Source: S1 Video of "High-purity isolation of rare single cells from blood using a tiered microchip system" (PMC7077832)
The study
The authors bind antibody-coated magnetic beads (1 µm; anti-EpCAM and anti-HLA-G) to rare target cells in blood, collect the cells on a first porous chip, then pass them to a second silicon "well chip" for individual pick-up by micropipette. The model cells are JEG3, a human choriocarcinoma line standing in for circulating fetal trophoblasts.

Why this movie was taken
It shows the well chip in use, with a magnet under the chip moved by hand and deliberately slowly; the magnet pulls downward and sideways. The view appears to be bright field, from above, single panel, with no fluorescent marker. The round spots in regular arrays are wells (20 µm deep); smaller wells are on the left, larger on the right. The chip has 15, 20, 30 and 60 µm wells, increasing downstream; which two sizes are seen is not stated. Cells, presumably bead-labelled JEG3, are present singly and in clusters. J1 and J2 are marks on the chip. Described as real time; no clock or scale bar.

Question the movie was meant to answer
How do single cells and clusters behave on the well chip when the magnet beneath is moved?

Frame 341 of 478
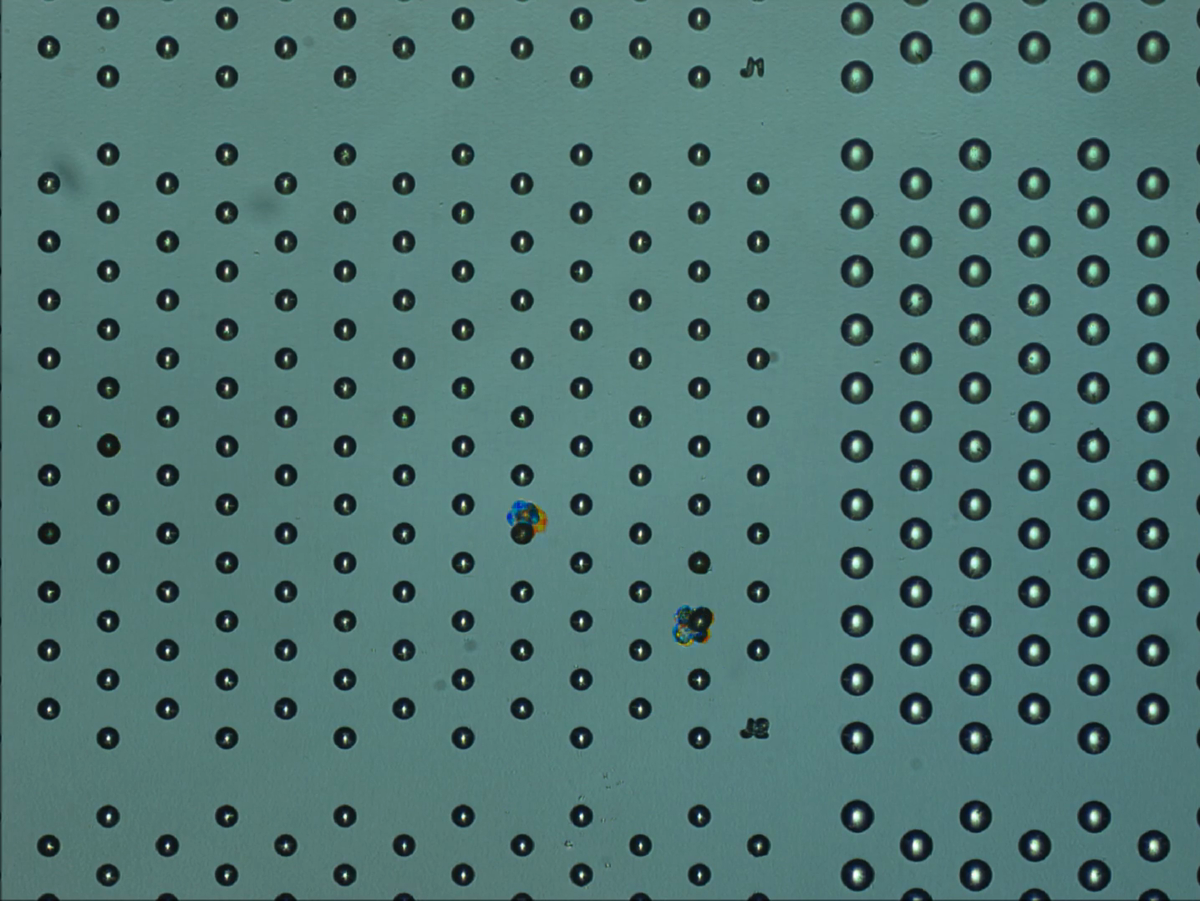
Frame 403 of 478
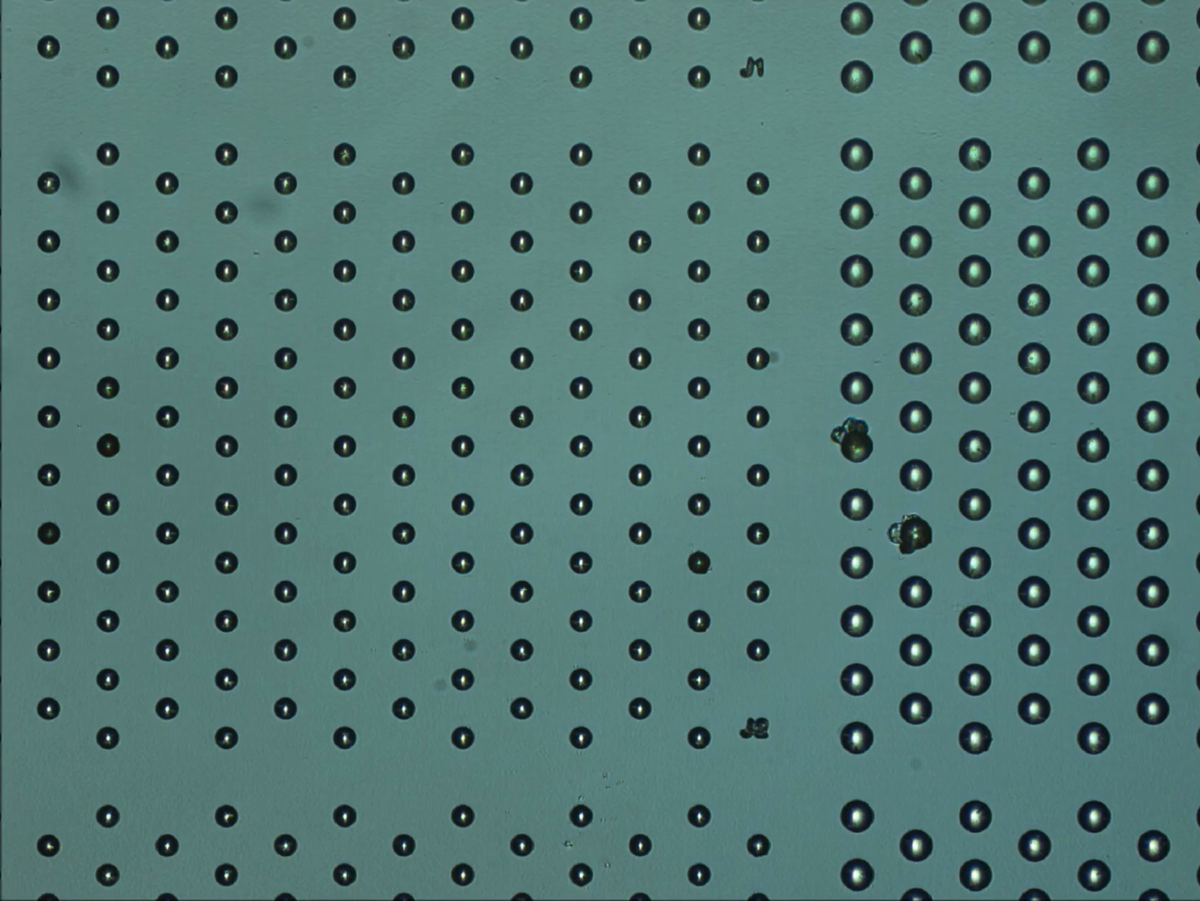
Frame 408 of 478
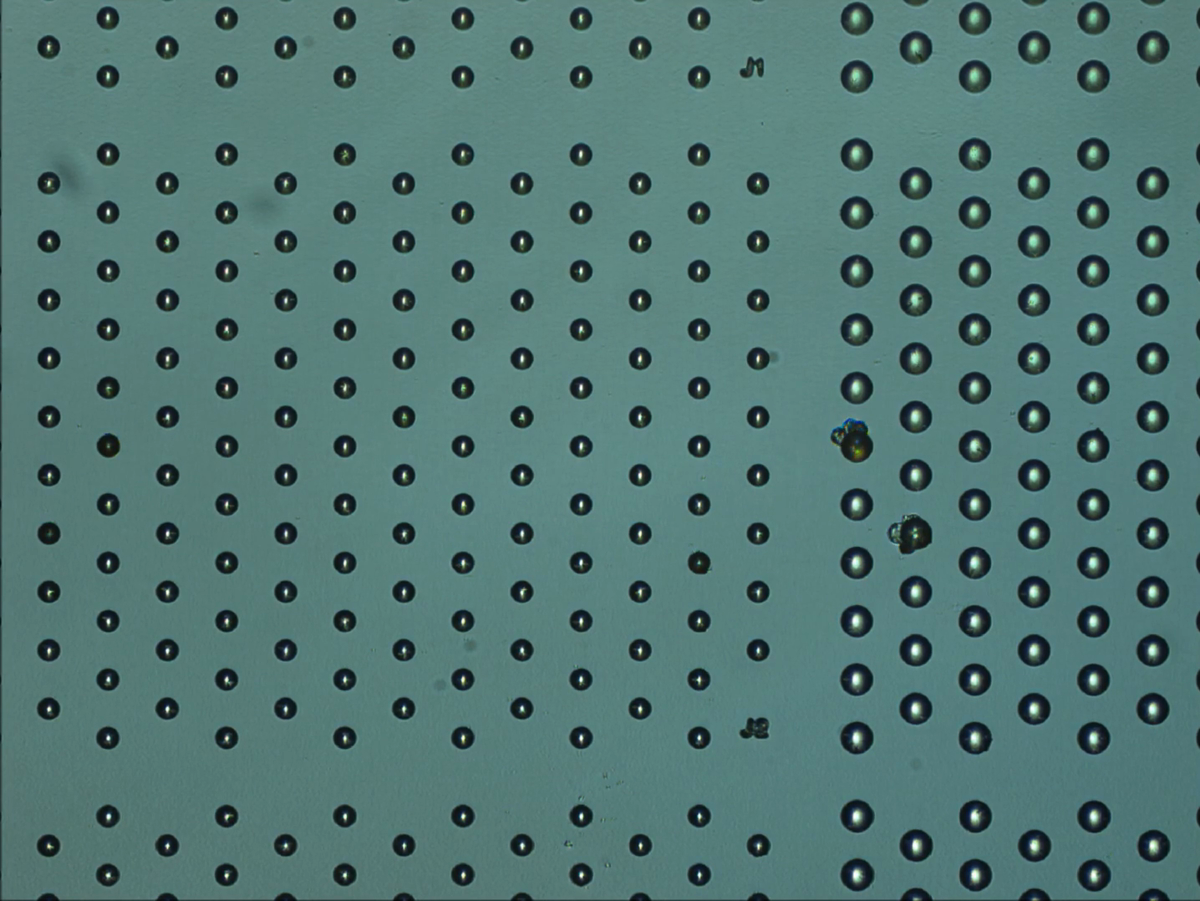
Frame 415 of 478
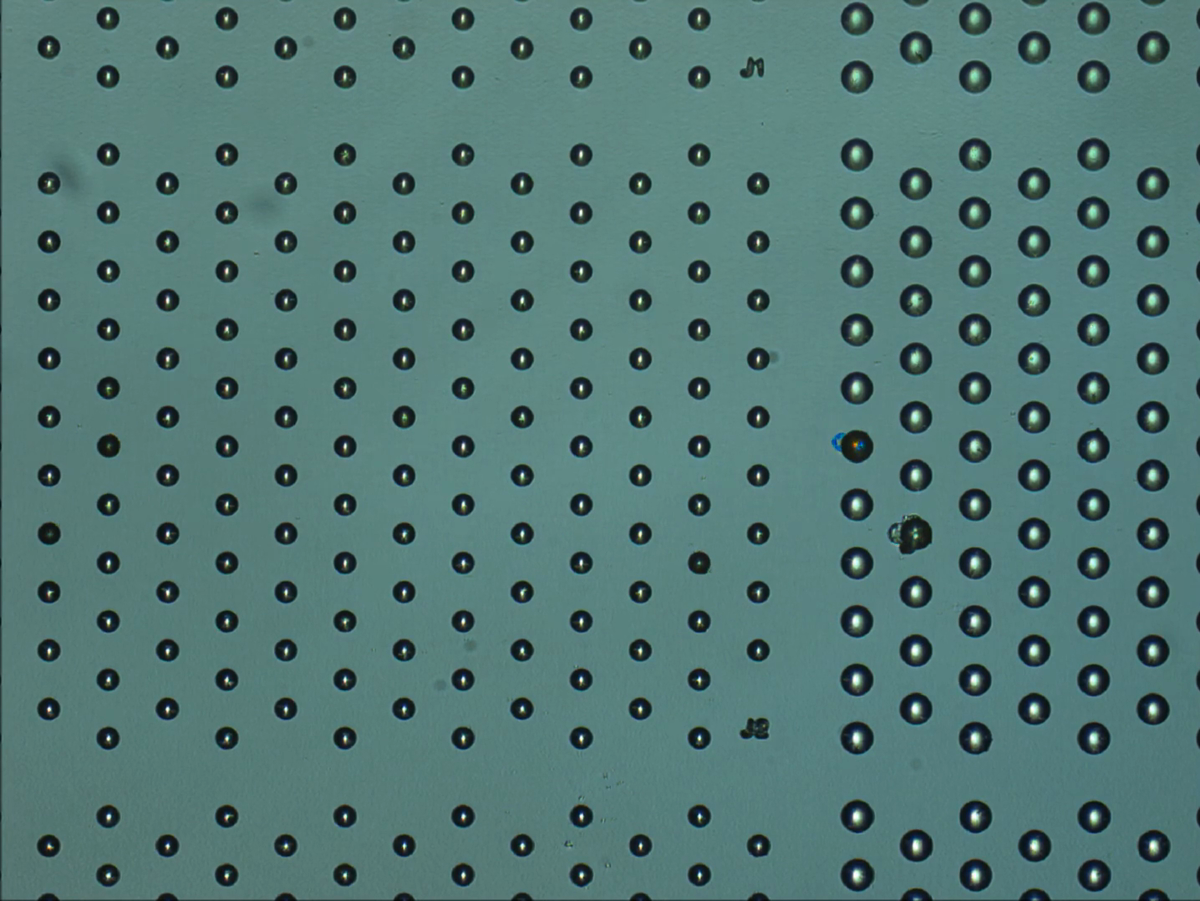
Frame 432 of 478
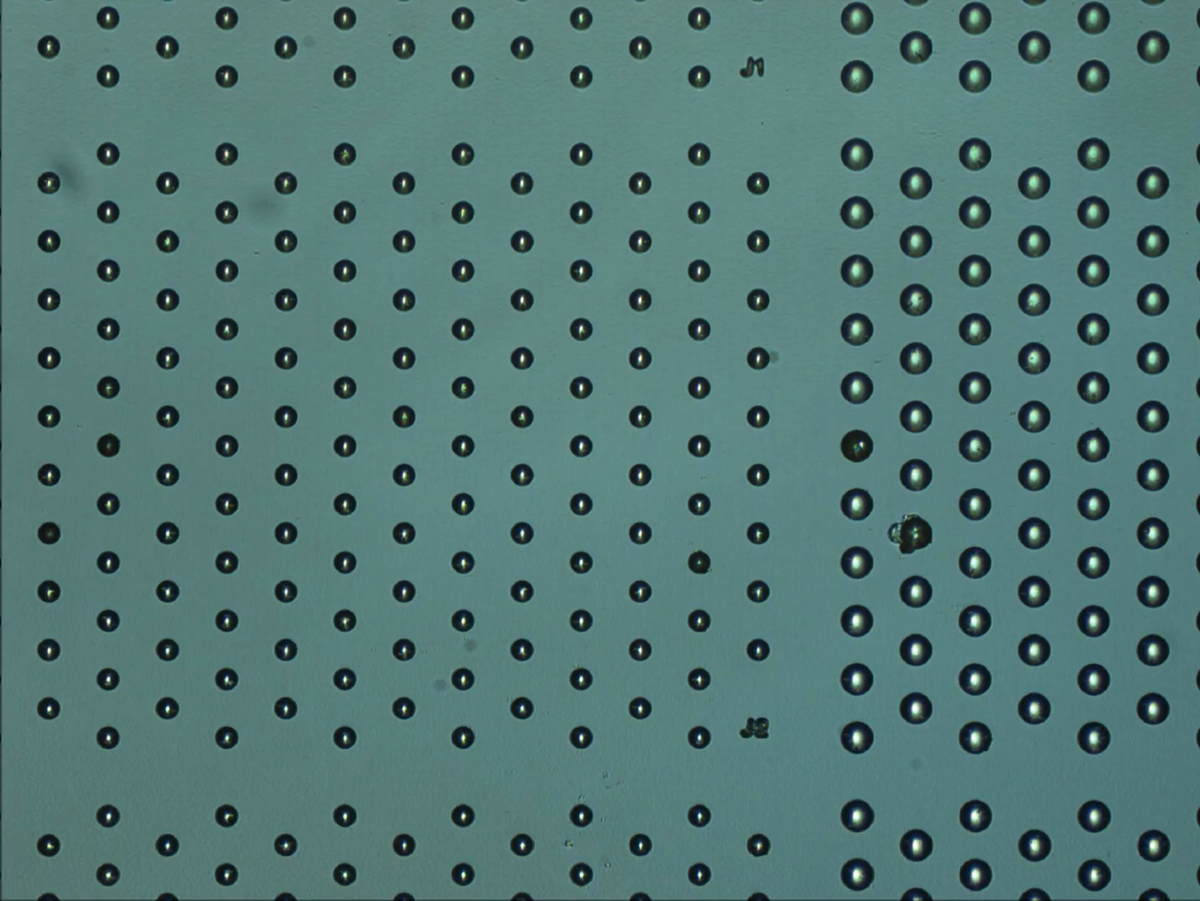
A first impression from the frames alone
Clusters of different size travel at nearly the same velocity at the same moment. At frame 363 each cluster is recorded twice, at two colour exposures. The two displacement vectors look nearly equal in length and direction, although the J2 cluster is visibly larger. At frame 377 both again move in the same direction, toward J1. If each cluster were at terminal speed under its own bead force, speed should depend on bead number and drag, and both change with cluster size. Near-equal speed fits three other cases better: both keep pace with the moving magnet, a common liquid flow carries them, or bead force and drag happen to scale alike. This bears on the unresolved choice between magnet and flow, which the notes left as a caveat.

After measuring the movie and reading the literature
Magnet pulls two cell clusters along together
Two bead-coated cell clusters of different size slid across a chip in much the same direction and, in one camera image, at almost the same speed, but in the other images where neither was caught on a well the larger one was faster.

The magnet's position, any liquid flow and the bead load of each cluster could not be measured here, so what follows separates what is seen from its cause.

Bead-coated cell clusters slide over the well chip while a magnet below is moved by hand. The first reader saw matching double images of two clusters near frame 363. The doubling is two moments of one camera exposure, red before blue, held for about nine video frames. In the exposure spanning frames 360-368 the smaller cluster moved 61.0±2.1 px and the larger 62.9±0.6 px, 3° apart. That observation is right, but it is 1 of 3 exposures after both came free. In the next two the larger moved about 1.6 and 1.2 times as far, with well edges interfering, and the headings differed by 26° and 3°. Just before, the larger had been held at a well and then covered about 96 px against 44 px.

The earlier slow sweep gives more cases. Over all 11 distinct moving exposures between frames 77 and 185, the clusters agree in direction within 25° in 8 and the larger is faster in 8. All three exceptions have the larger cluster 19-30% over a well, although one equally overlapped exposure (130) is not an exception. Where both clusters lie less than 10% over a well, directions agree within 20° in 5 of 5 and the larger is faster in 5 of 5. Between 194 and 258, with both on wells, neither agrees reliably. Near-equal speed is therefore not general, which meets the first reader's refuting condition with one reservation: the larger cluster is always to the right, so size and position in the field cannot be separated. The clusters differ only 1.3-1.5x in area.

A common driver is likely. Headings turn and reverse, and the leftmost object moves more rightward than the rightmost cluster in 11 of 12 exposures, as a converging magnetic pull would give. No tracer was found, so flow is unlikely, not excluded. Stage motion is excluded by static marks. Why speeds sometimes match is untested.

The paper already says that all cells slide with the magnet, and its opened figures (1-6, 8, 9) show no speeds. Magnet-dragged transport balanced by friction is published. What remains new is the measured motion of one pair in one movie, which is of little consequence without a motorised magnet, tracer beads and a wider range of sizes.

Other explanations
(a) Bead force against viscous drag, speed rising mildly with size. For: larger faster in 5 of 5 low-contact exposures, ratio 1.19-2.1; for 1.3-1.5x area a ratio of roughly 1.15-1.4 would be expected (inference). Against: 1.03 in exposure 360-368; a third and smallest object is faster than the smaller cluster in 4 of the 6 exposures 130-176. Successive exposures are not independent. Probability 0.45. The two sizes are too close for one equal pair to decide.

(b) Common liquid flow. For: shared direction; no tracer was found to rule it out. The text does not say whether the pump is off during the sweep. Against: turns and reversals, left-right difference in sideways velocity in 11 of 12, authors' statement that the magnet moved the cells. Probability 0.08.

(c) Position in the magnet's field, not size, sets the speed difference. For: larger cluster is always further right; cannot be separated here. Probability about 0.35 as a contributor.

(d) Snagging on wells. For: all 3 direction exceptions have the larger cluster 19-30% over a well; 351-359. Against: exposure 130 has 26% overlap and moves normally. Probability about 0.8 as a contributor.

(e) Camera or stage motion: excluded for the displacements (0.15 px static offset). (f) Duplicate video frames: real, and they reduce frames 350-377 to 4 exposures.

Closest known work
PMC7077832 (opened): source; same movie, all cells slide with the magnet, no speeds.
PMC6109070 (opened at passages), nearest other: a magnet moved beneath a chip drags a magnetic liquid marble to fill microwells, described as horizontal magnetic force against friction. Same drive; differs in being one droplet and not cell clusters of two sizes.
PMC8535073 (opened at passages): terminal velocity law; a cluster of n particles feels up to n-fold force with changed drag. Differs in being in bulk liquid.
PMC9783610 (opened at passages): many particles keep step with a rotating field. Differs in using patterned tracks.
PMC4805241, PMC7935980: search openings only, not opened.
Left as new: only the measured speed and heading of this one pair; 6 searches found no paper making that comparison.

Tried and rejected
My first version used only exposures 130-176, picked after seeing them, and quoted 6 of 6 and a permutation p of 0.003. Both are withdrawn as evidence: the choice was not independent, and successive exposures are correlated. A check measured all exposures from 77 to 258 with well overlap; the under-10% rule was set after the shifts were known, so it too is exploratory.
Automatic blob tracking lost the right single cell and, late on, the larger cluster; those rows were not used. Summed path length was rejected because the larger cluster's centroid is biased by wells. The tracer search had only the cells and clusters as positive control and cannot see particles below its contrast. Reading field order from the S2 pipette failed. Speeds in physical units are not given because the red-blue delay is unknown.

